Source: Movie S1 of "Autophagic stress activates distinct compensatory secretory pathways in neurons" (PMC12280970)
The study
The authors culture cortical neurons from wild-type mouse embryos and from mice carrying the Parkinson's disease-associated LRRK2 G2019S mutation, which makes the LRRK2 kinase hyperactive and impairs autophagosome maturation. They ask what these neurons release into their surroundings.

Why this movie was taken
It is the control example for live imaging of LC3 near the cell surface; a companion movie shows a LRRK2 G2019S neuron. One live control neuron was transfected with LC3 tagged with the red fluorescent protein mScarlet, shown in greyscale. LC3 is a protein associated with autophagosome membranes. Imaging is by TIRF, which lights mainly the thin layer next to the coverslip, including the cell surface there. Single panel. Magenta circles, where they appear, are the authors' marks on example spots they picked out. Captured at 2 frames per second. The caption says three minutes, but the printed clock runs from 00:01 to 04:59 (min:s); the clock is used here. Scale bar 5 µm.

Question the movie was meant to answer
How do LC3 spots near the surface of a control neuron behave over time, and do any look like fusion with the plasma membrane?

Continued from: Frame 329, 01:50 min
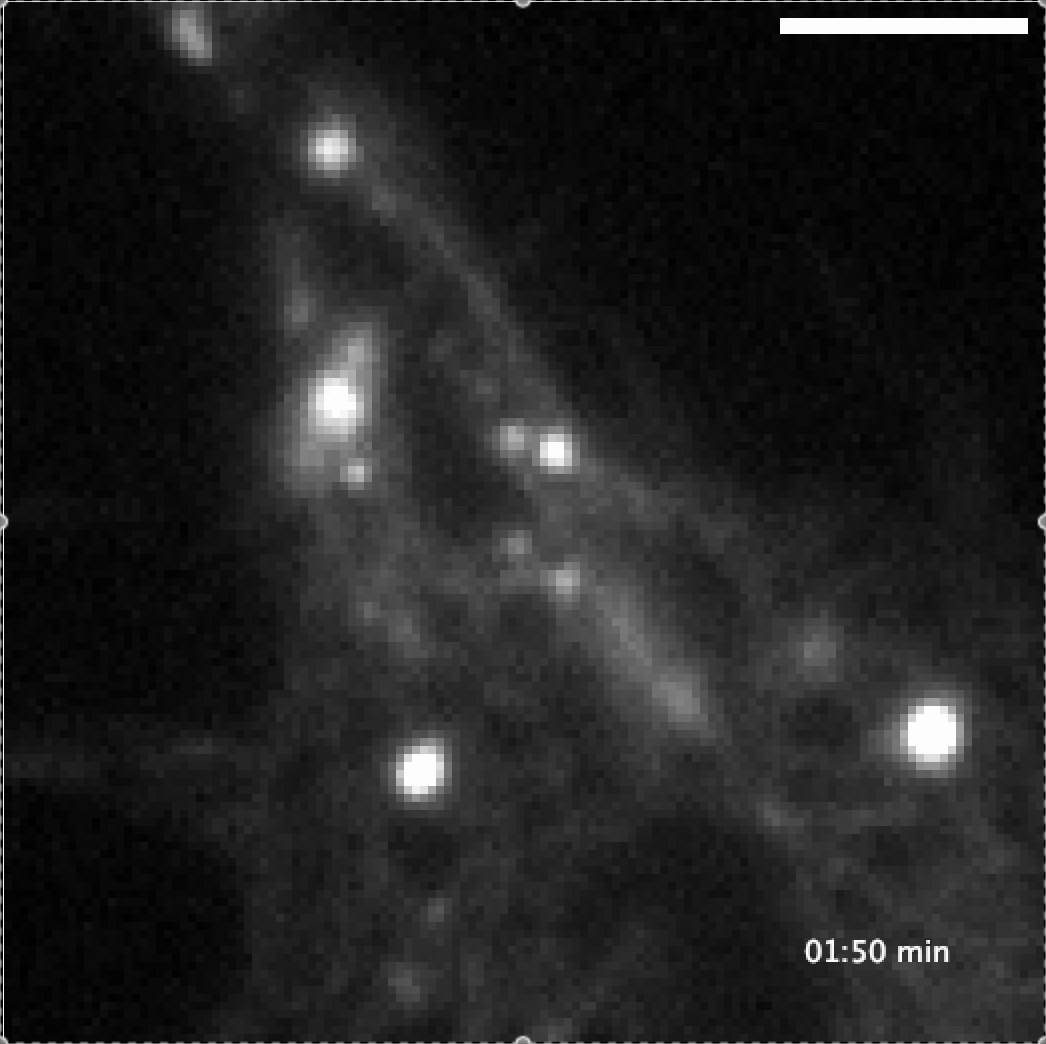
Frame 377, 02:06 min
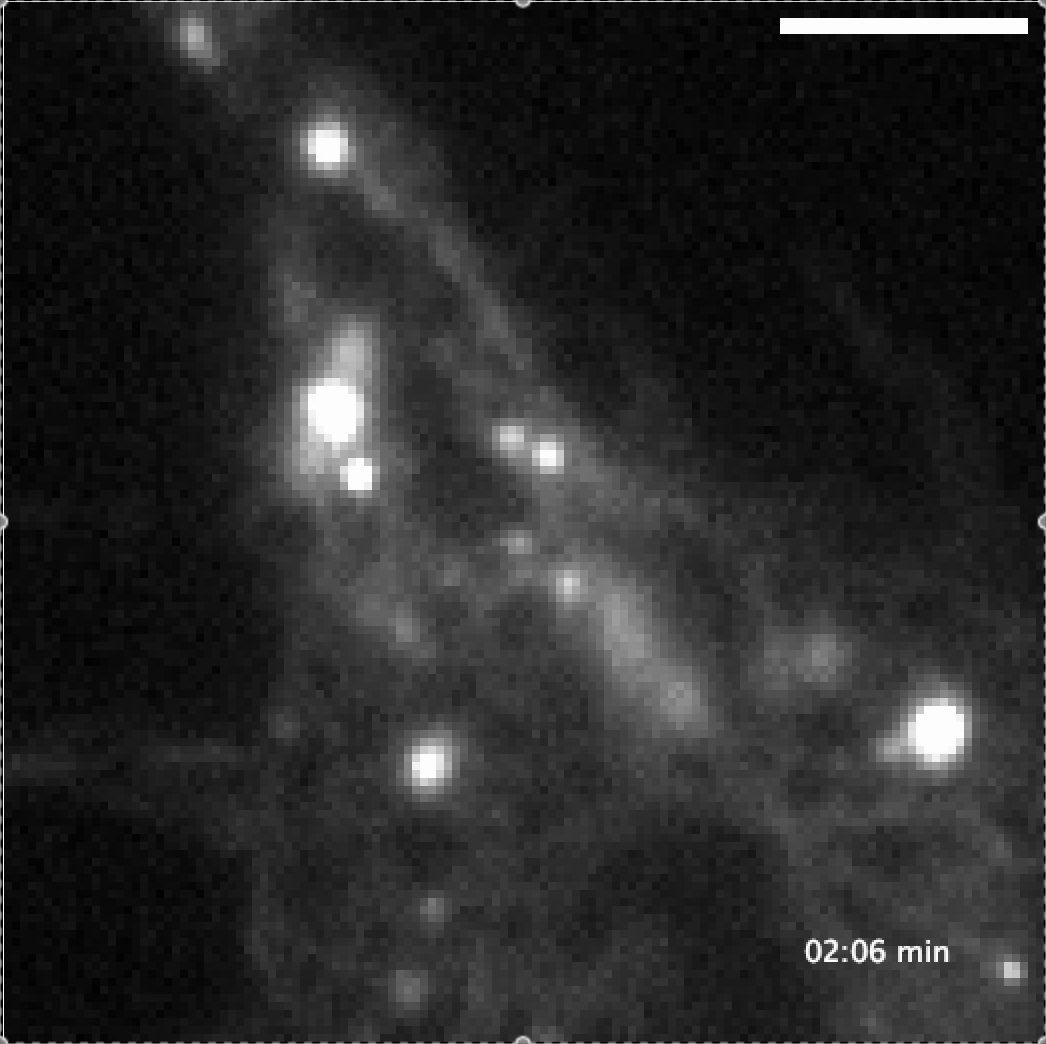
The neuron keeps delivering small LC3 compartments to its adherent surface while the larger ones stay. The companion beside the large compartment on the flank of the LC3-poor patch brightens strongly by 1:56 and holds that level, as expected of an organelle settling and staying near the membrane. Meanwhile the large compartment in the broad region dims until about 1:59 and partly recovers. These opposite changes argue against a shared focus shift or bleaching.

A compact spot enters from beyond the view at the far margin, travelling about a micron inward in just over a second by 2:04, then drifts about 0.3 µm back by 2:06. That is motor-like delivery along the surface, rather than an organelle rising from deeper.

A faint spot below the patch appears around 1:59, shifts about 0.9 µm in under a second and is lost by 2:01. Fusion would be expected to stay in place, so this is better read as an organelle passing through the thin layer. The adjoining LC3-rich strand broadens by 2:06, perhaps as cytoplasm or organelles settle lower.

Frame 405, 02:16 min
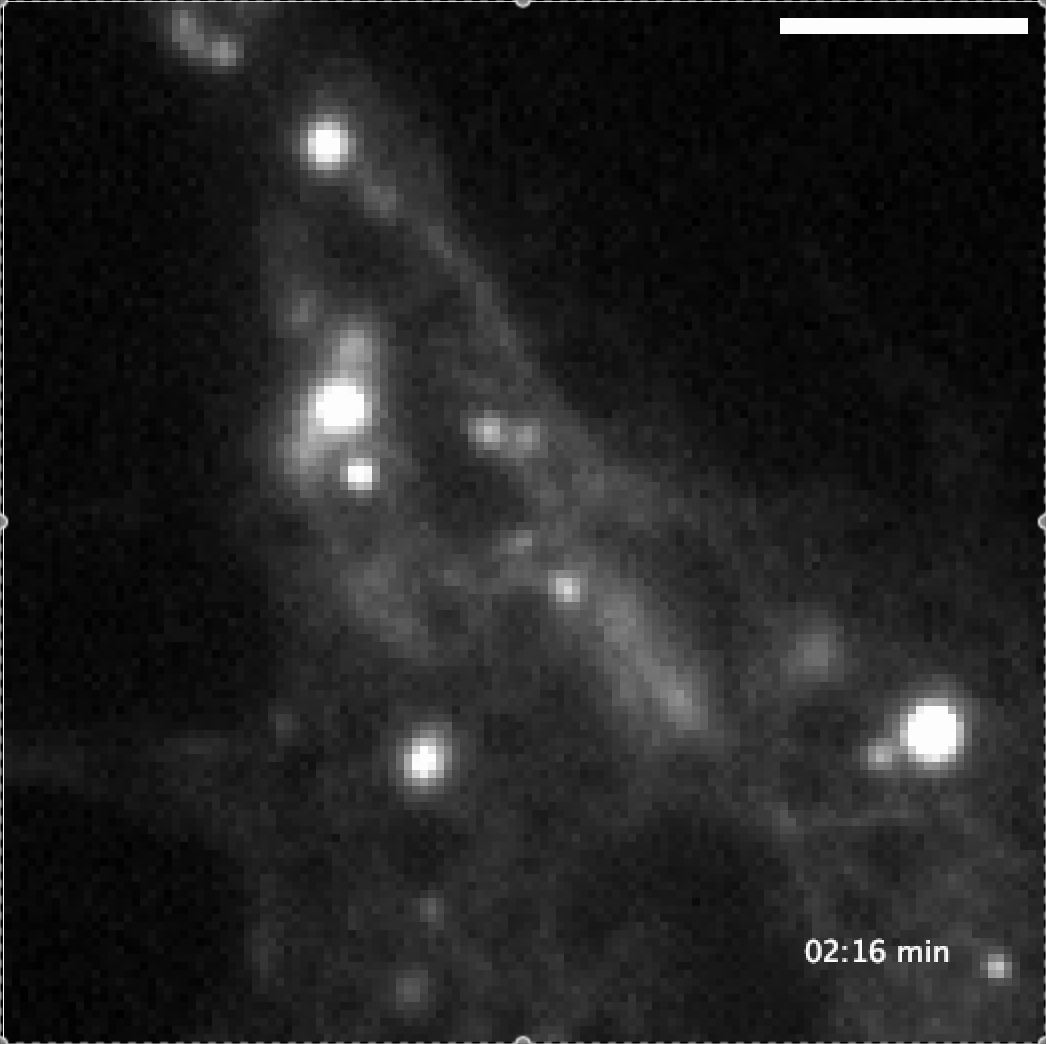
The neuron shifts a pair of LC3 compartments on the upper flank of the LC3-poor patch as a unit. They hold until about 2:11, then both move roughly half a micron toward the patch while keeping about 0.8 µm apart. That suggests attachment to a common structure, such as a microtubule or shifting cytoplasm. The member farther from the large bright compartment dims over about five seconds as its partner stays bright. It remains visible without a halo, so retreat is likelier than complete fusion.

At the tapering end, one elongated LC3 signal resolves into two spots by 2:13, the nearer one lying closer to the cell body. Fission is possible, but two touching organelles separating looks the same. The spot at the far margin moves outward by 2:09 and returns by 2:11, resembling short bidirectional motor movement or tethered swaying.

A compact spot near the lower margin shows briefly at 2:10, is bright about half a micron farther in at 2:13, and lies about 0.65 µm back toward the edge of the view at 2:14 before it is gone. If this is one organelle, it is being carried in and out of view, so its brief appearances do not need fusion to explain them.

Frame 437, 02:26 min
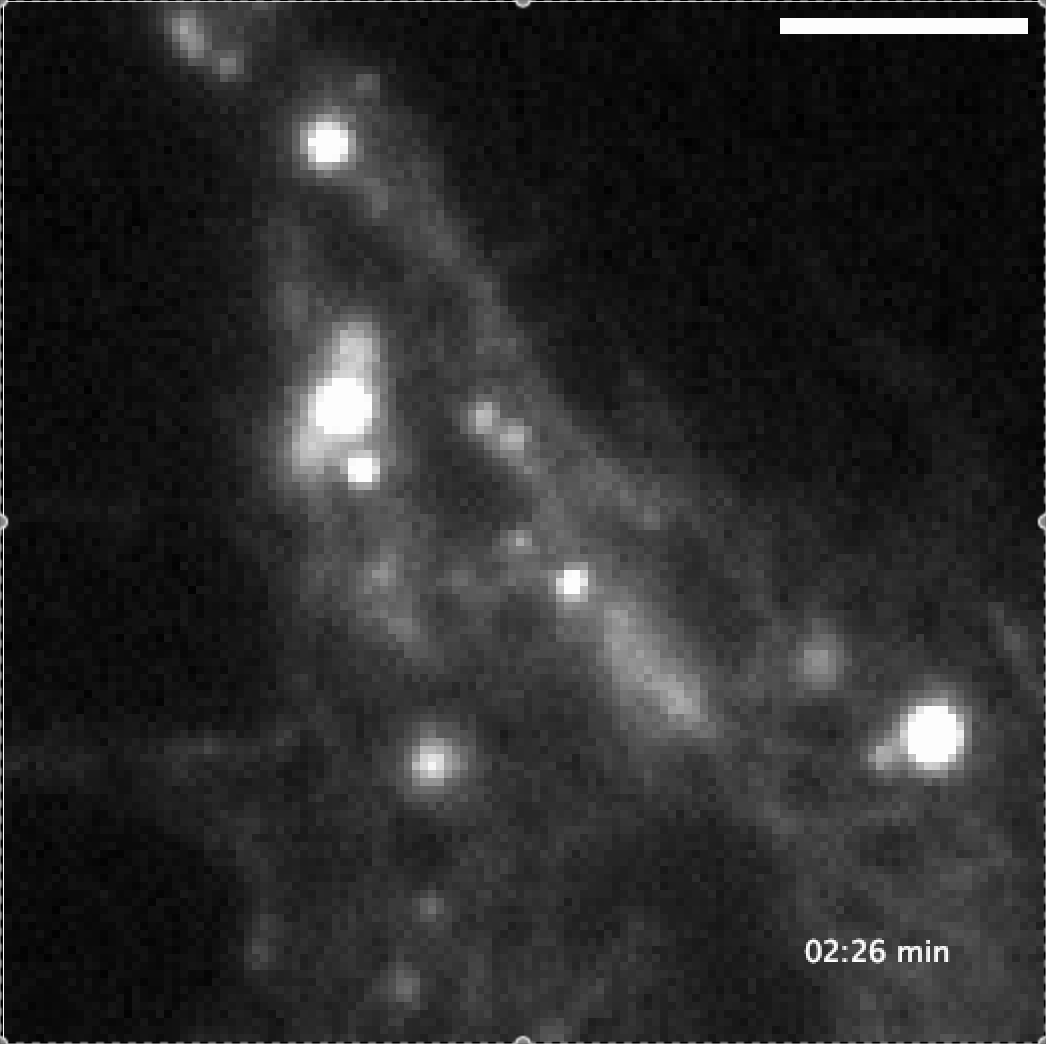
The neuron's large LC3 compartment in the broad region makes an abrupt but reversible change: it loses much of its brightness between 2:17 and 2:20, looks blurred, then regains a compact core by 2:26 within about 0.2 µm of its starting place. This is the most fusion-like drop so far for a large compartment, but the recovery argues against complete release. Tilting or lifting away from the membrane is likelier, though a brief partial release cannot be excluded. The compartment below the LC3-poor patch brightens steadily meanwhile, so the whole field has not lost focus.

In the pair on the patch's upper flank, the dimmed member recovers by 2:25, supporting the retreat inferred earlier. The pair also pivots while staying about 0.7 µm apart, as linked or co-tethered organelles would.

The spot at the far margin dims, shifts outward by about 2:21 and is then gone, so it probably travelled out of view rather than fused.

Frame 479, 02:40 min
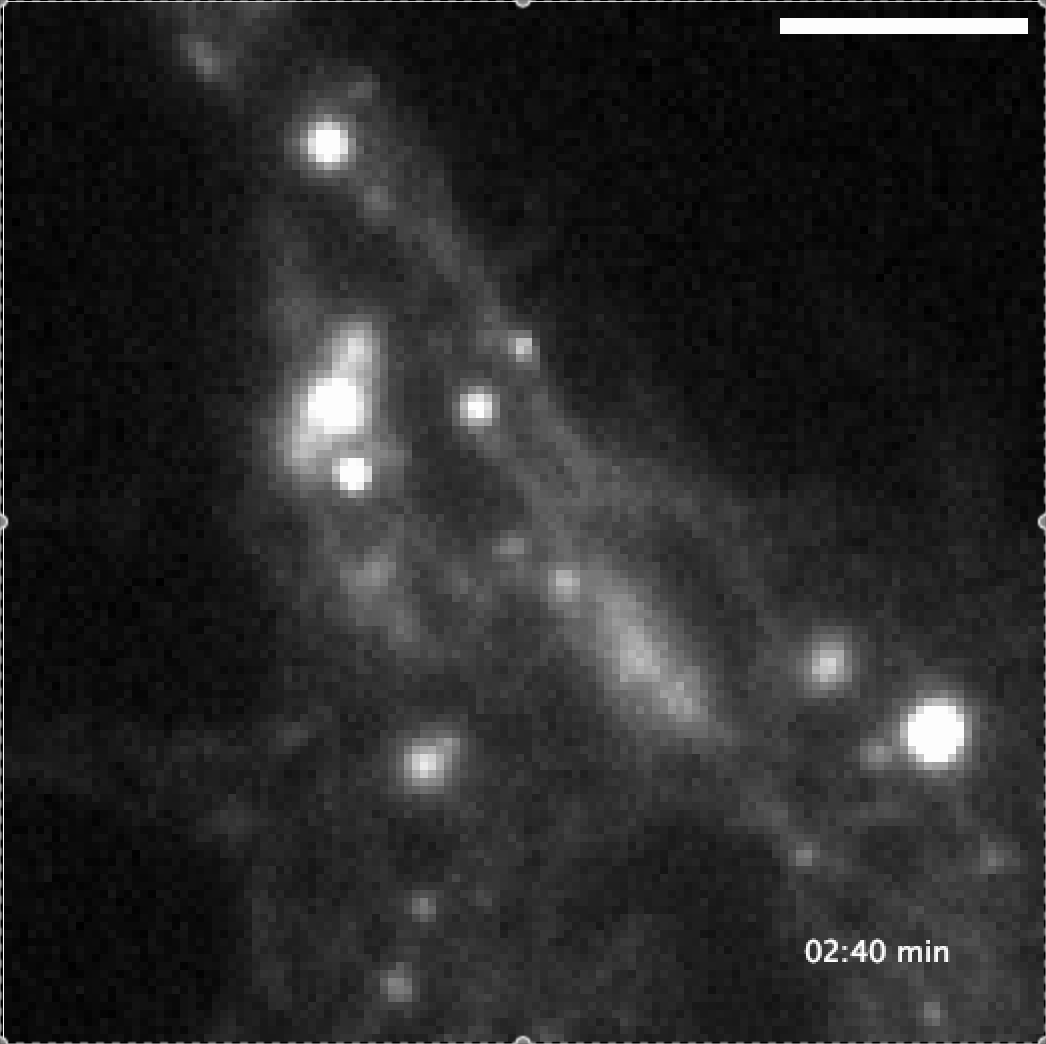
The neuron now shows its clearest directed LC3 transport. A small compartment, faint along the upper cell edge at 2:36, brightens by 2:38 and runs continuously about 3.3 µm toward the tapering end, ending at 2:40. That is roughly 0.7 µm/s, within the range for motor-driven organelles on microtubules in other neurons; late endosomes in cultured cortical axons average about 0.4 µm/s [PMC5235353]. Its straight, steady path contrasts with the tethered swaying elsewhere.

On the far flank, a hazy LC3 signal about 2.5 µm from the large compartment condenses into a compact compartment and nearly doubles its contrast. The field is steady, so this is probably organelles clustering or settling, or LC3 being recruited.

The large compartment in the broad region dims and blurs again until about 2:33, then recovers with a side lobe about 0.7 µm from its core. That favours two attached organelles tilting over complete release.

On the patch's upper flank, one member of the pair fades gradually while its partner sharpens; retreat or close overlap would explain this. The compartment just below the patch also dims slowly in place. Neither shows a spreading halo, so fusion remains unsupported.

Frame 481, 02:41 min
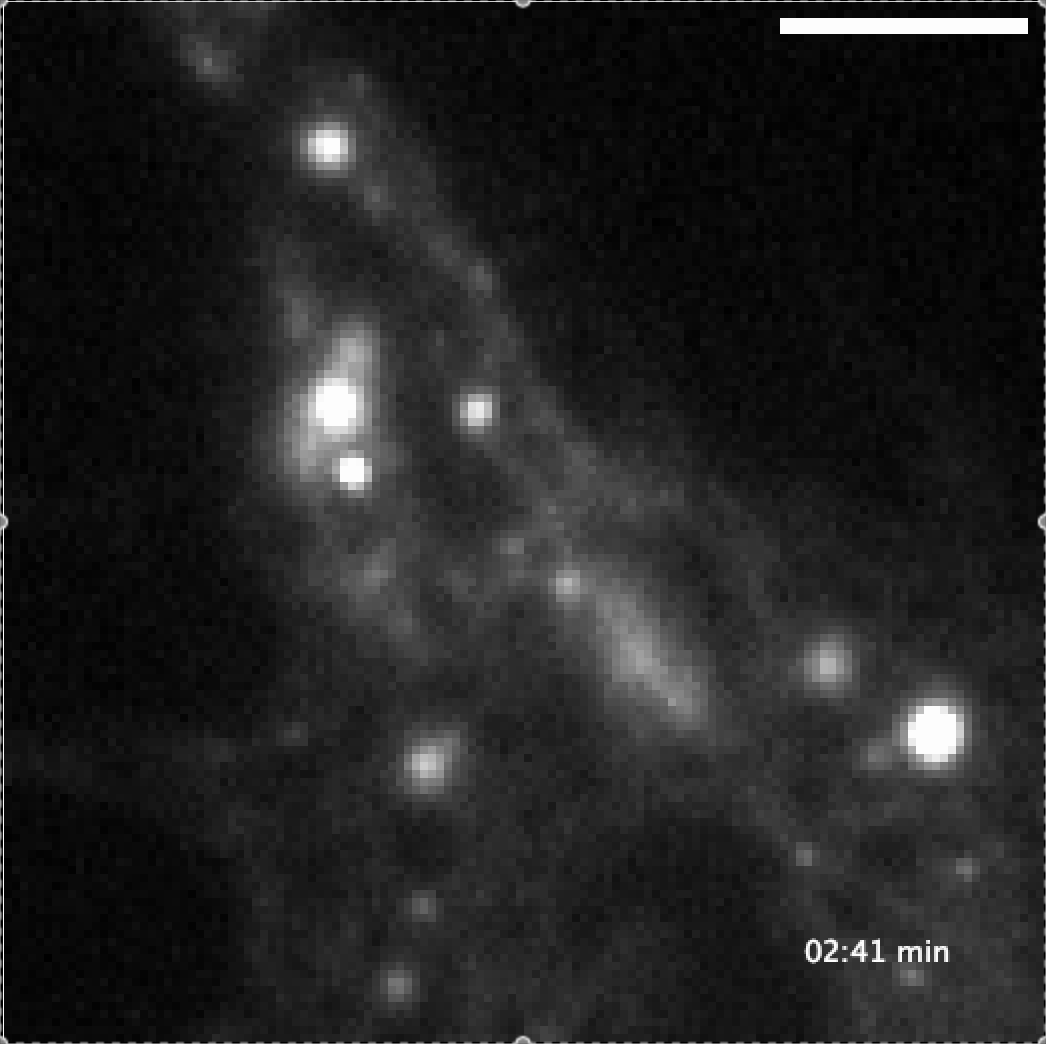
The neuron's moving LC3 compartment probably continues its motor-driven run along the upper edge toward the tapering end. Its bright spot disappears from the 2:40 position, and a much fainter one appears about 1.7 µm farther along the same line by 2:41. The direction matches the run so far, which favours one organelle travelling on a microtubule. The move takes under a second, however, so it implies about 2.5 µm/s, over three times the earlier speed; a fast burst is possible, but so is a second organelle ahead of one that has left the layer. The spot's loss from its old position could be mistaken for fusion, but the spot ahead and absence of a halo favour transport. The whole field loses almost a fifth of its signal at this moment, which explains only part of the dimming; moving deeper or blurring while travelling probably explains the rest.

Two small compartments beyond the large far-flank one also shift about 0.5 and 0.8 µm, suggesting short transport or cytoplasmic flow. The large compartments stay put, as expected if they are held near the membrane.

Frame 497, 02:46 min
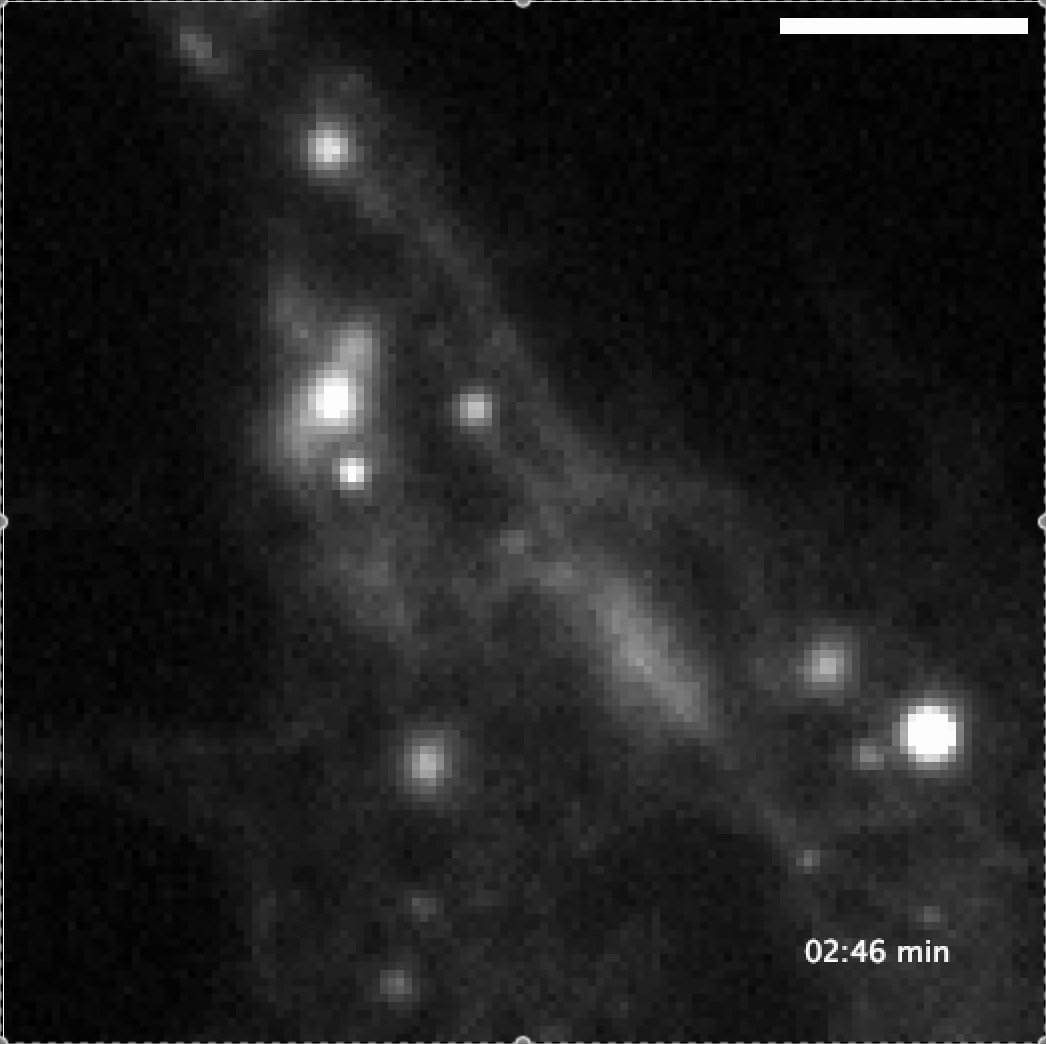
The neuron's travelling LC3 compartment slows or leaves the imaged layer. Its spot advances along the upper edge by a little under 1 µm by 2:42, shorter than the previous steps, then blurs into a faint streak with no clear spot ahead. The motor has probably paused or carried it deeper, since motor-driven runs in other neurons are often interrupted.

A small compartment beyond the large far-flank one also moves about 1.2 µm, mostly before 2:44, then nearly stops, as in a short motor run or cytoplasmic flow.

The compact spot at the end of the LC3-rich strand fades from about 2:44 and is almost lost by 2:46. The large compartment in the broad region loses its side lobe, so a partner organelle may have retreated or rotated behind it. Several stationary compartments dim together over these seconds, so slight defocus or bleaching may contribute. With no flash or spreading halo, these losses do not support fusion.

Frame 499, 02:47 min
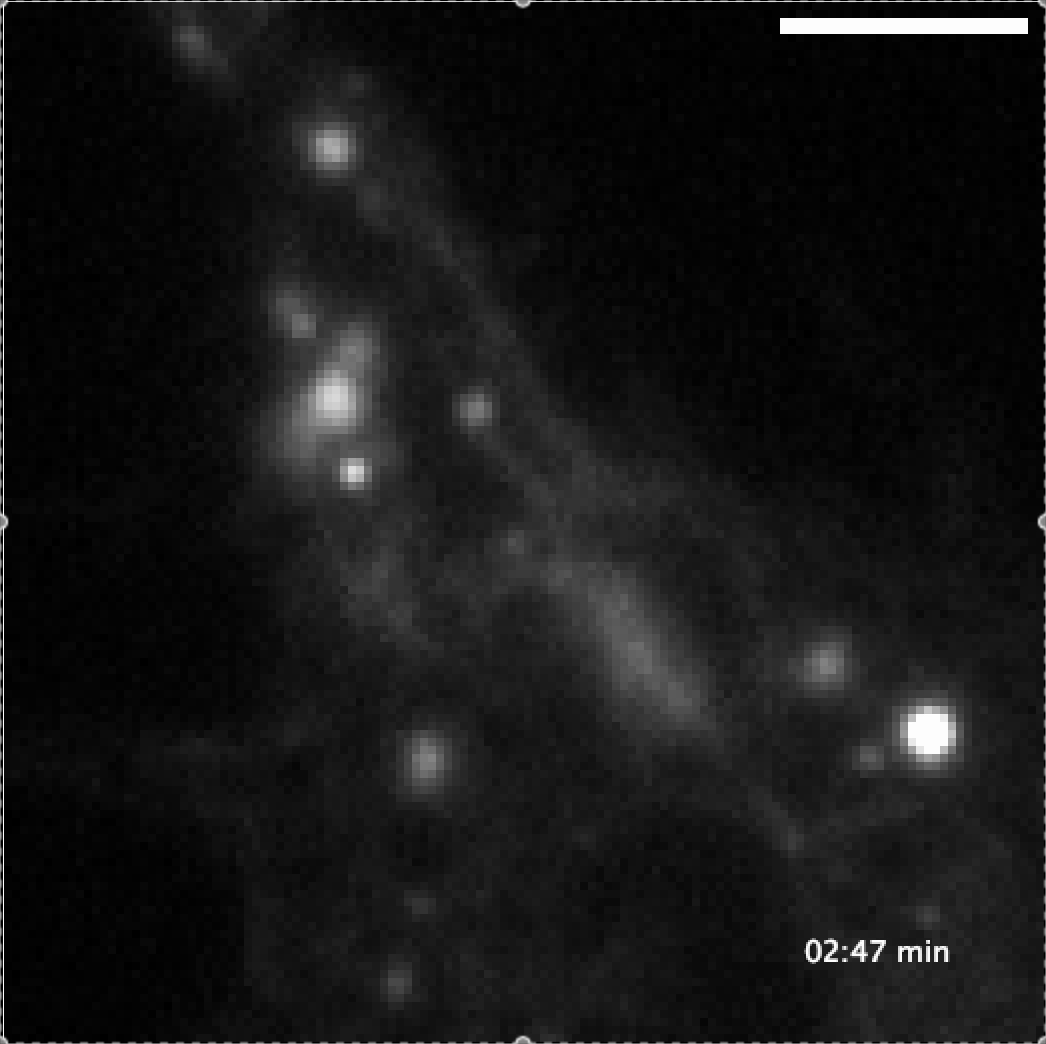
The neuron's LC3 compartments stay where they were over this second, and none shows a convincing fusion event. Nearly all of them dim together with the cytosolic LC3 in the broad strand, while keeping their positions and mostly their outlines. Separate organelles would not empty or retreat in unison, so a shared drop in excitation or a slight change in focus or adhesion explains this better than release. It is also rather abrupt for bleaching alone.

One compartment runs against that trend. About 2 µm from the bright, haze-surrounded compartment, a diffuse LC3 signal condenses into a small, slightly elongated spot, probably as an existing organelle settles nearer the membrane. It needs to persist to be convincing.

On the thin strand leading away from the LC3-rich band, the faint spot lies about 0.4 µm closer to the band and is less distinct. This could be a short backward movement, or the organelle fading to leave only the strand's branch point visible.

